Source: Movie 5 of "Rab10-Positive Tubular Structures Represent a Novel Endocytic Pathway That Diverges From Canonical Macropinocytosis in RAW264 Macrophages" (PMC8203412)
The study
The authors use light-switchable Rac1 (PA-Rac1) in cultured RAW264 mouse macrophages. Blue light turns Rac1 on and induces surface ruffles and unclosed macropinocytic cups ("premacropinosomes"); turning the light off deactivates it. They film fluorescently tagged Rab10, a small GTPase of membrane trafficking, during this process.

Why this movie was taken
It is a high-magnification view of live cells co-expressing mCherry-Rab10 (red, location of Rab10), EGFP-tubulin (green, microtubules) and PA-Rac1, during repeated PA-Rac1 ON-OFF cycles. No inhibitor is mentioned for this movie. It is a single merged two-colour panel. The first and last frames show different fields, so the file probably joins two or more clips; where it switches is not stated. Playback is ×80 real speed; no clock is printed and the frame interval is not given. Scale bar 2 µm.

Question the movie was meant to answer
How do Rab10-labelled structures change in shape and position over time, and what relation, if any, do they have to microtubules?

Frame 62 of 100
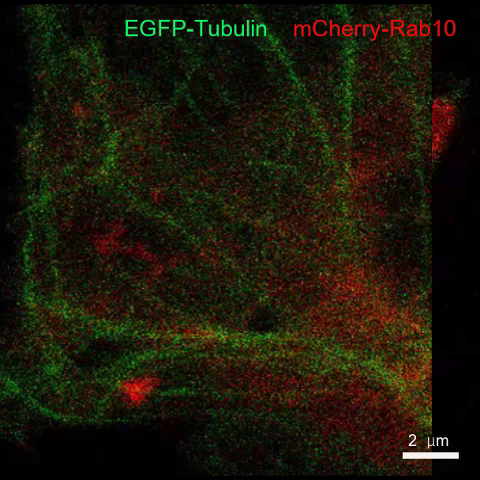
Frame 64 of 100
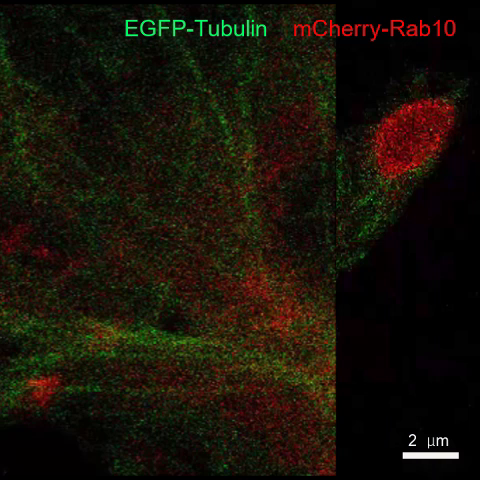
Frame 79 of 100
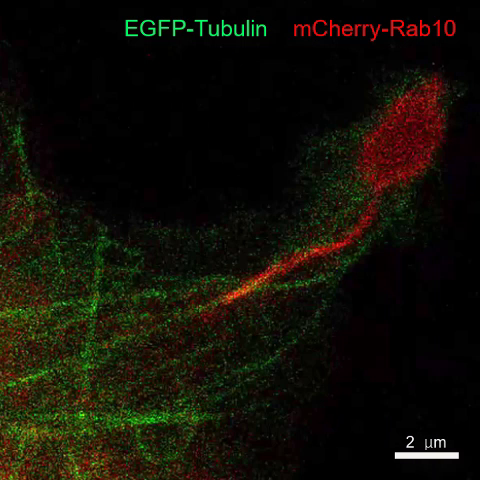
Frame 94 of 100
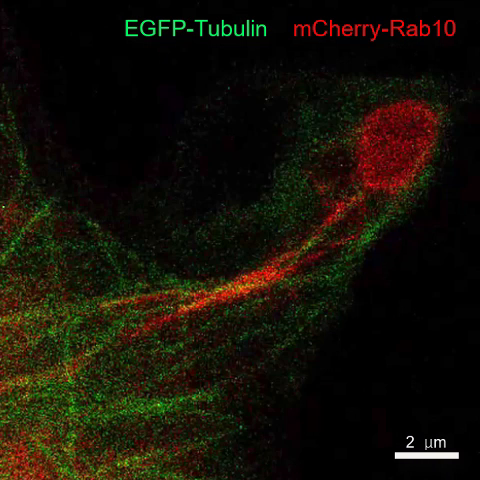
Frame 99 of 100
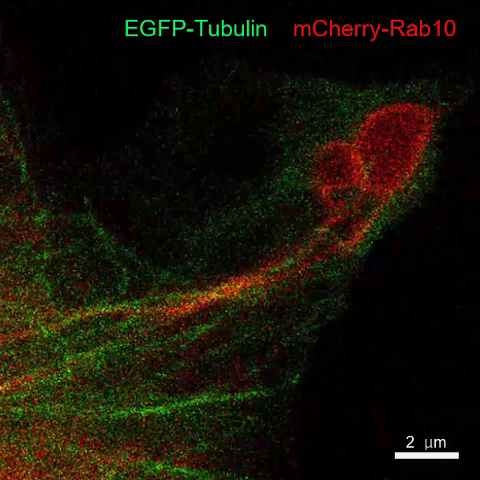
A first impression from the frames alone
The straight older arm breaks its Rab10 continuity and kinks just as the new arm appears. Seen: at frame 93 Rab10 lies along one straight path. At frame 94 the near part ends as a bright blunt stub, a gap follows, and the far part is faint and bent near a crossing microtubule; simultaneously a second arm about 3 µm long is present on a different track. Inference: a taut tubule may have been cut or snapped, leaving a slack far piece held at the crossing while the near membrane was redirected. The microtubule path also shifts, so bending or breakage of the track could be the trigger. The notes allow scission but do not use the kink as evidence about tension.

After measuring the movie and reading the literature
Older Rab10 arm dims as a new one appears
In one cell, between two images about 15 seconds apart, an older Rab10-coated membrane tube faded over less than a micron and bent slightly while a new branch appeared on another microtubule; whether the tube was cut, and why it bent, cannot be told from this film.

First, what cannot be tested: this is one event in one cell, at about 15 s per image, in a single plane, with no membrane marker. Whether the tube was cut, and whether tension or a moving microtubule bent it, is untested.

What is seen. Repeated frames mean that frames 93 to 96 hold three images. Between the first two, a new arm about 2.8 µm long appears on the upper microtubule track (contrast 7 to 65). In the same step the older arm dims over 0.8 µm and bends by about 0.33 µm. One to two images later the gap is near background (p 0.04 to 0.19) and the near arm has lost two thirds of its contrast.

Is the gap empty at frame 95? The results conflict. A search just beside the expected line finds Rab10 at 22.7, which none of 600 background placements reaches. Sampling along the traced path gives 9.7±4.2, within background. The dimming is firm; a bridge is possible, not shown.

Why the bend? A crossing microtubule, almost still before, moves inward by 0.26 to 0.55 µm near the kink in that interval, so a shifting network is a plausible cause. Against this, the microtubule stays displaced when the kink has gone, and tubulin beneath the tubule fits a straight path as well as a bent one. The snap idea needs slack, yet the kink holds only about 0.1 µm of extra length and the far piece is nearly straight one image later. That makes a snap less likely without excluding it. Local tilt out of the plane is also open.

A caution comes from Movie 8. On 2 of 2 arms traced in one cell, Rab10 fades while EHD1 rises on the same tubules, so a dim Rab10 stretch need not be missing membrane. EHD1 continuity there is by eye, and bleaching was not excluded. The full combination recurs in none of 4 other movies opened, three of which lack tubulin.

The paper does not report the event in the passages read; its Fig. 4B shows this cell but stops one image earlier, and Fig. S1 concerns cup fate. The nearest known work, which I opened, is friction-driven cutting of motor-pulled tubes (PMC5576516). What remains new is one description of an older arm fading as a sister arm appears.

Verdict: dimming, small kink and coincidence with the new arm confirmed for this event; a break at frame 94 not confirmed; cause cannot be told. A membrane dye or EHD1 with fast z-stacks would decide.

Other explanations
These can overlap, so the figures do not sum to 1.
1) True scission at or soon after 94-95, with the near arm withdrawing or draining into the new branch; about 0.45 that a cut occurs by frame 100. For: gap signal no longer clearly above background (p 0.04-0.19) and near arm down by two thirds at 98-100; centred gap signal already low at 95. Against: possible bridge at 95; no membrane marker.
2) The reader's tension snap, slack far piece caught at the crossing; about 0.15. For: same interval as the new arm; centred gap signal low. Against: about 0.1 µm excess length; far piece nearly straight one capture later; no recoil resolvable at 15 s. Not excluded.
3) Part of the arm leaves the confocal plane; about 0.25. For: single plane and local tubulin change; tubulin contrast is also negative in the gap. Against: global sharpness steady, which does not test local z.
4) Microtubule break as trigger; about 0.1. For: lower-track tubulin falls 48 to 21 and 30 to 18 from 93 to 95. Against: no free end seen; sideways motion gives the same fall.
5) Splice, compression or saturation; under 0.05. Against: distinct captures, both channels change, no clipping.

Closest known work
Nearest: PMC5576516 (opened). Motor-pulled, BAR-scaffolded membrane tubes are cut by friction and local tension, with force measured in vitro. Same idea as the reader's inference; differs in protein, membrane and proof. 
PMC7156633 (opened): kinesin-1 and microtubules needed for tubules to detach from early endosomes in dendritic cells; different organelle.
PMC8339009 (opened): removal of Rab10 promotes plasma-membrane scission in Salmonella invasion; different setting.
PMC8203412 (opened, source): same tubules, extension only.
PMC11760598 (opened): Rab10 tubulation in CMV infection, EHD1/Pacsin2 suggested for fission.
PMC7511005 (search result only): EHD1 implicated in endosomal fission.
Left as new: one descriptive instance of an older Rab10 arm fading and bending in the same interval as a sister arm appears on another microtubule. No new mechanism.

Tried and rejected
Ridge tracing: jumped to the upper arm at 98 and gave 17-25 at 100 across the gap, but a tracer selects bright noise; replaced by fixed segments with a random null. At 95 the same tracer gave only 9.7 in the gap, which counts against the bridge and is kept. Registration first failed on a library argument; exhaustive cross-correlation showed lower similarity but only a 3 px bulk shift near the crossing. Tubulin on straight against kinked path at 95: 20.7/18.0 against 25.6/12.0, inconclusive; tubulin 27.6 was found on a continuation (x95-128) not followed by the red arm. A bud of the new arm before frame 94: none found (4.4, 0.2). Claims withdrawn: that a continuous Rab10 bridge is shown, and that microtubule movement already explains the kink.

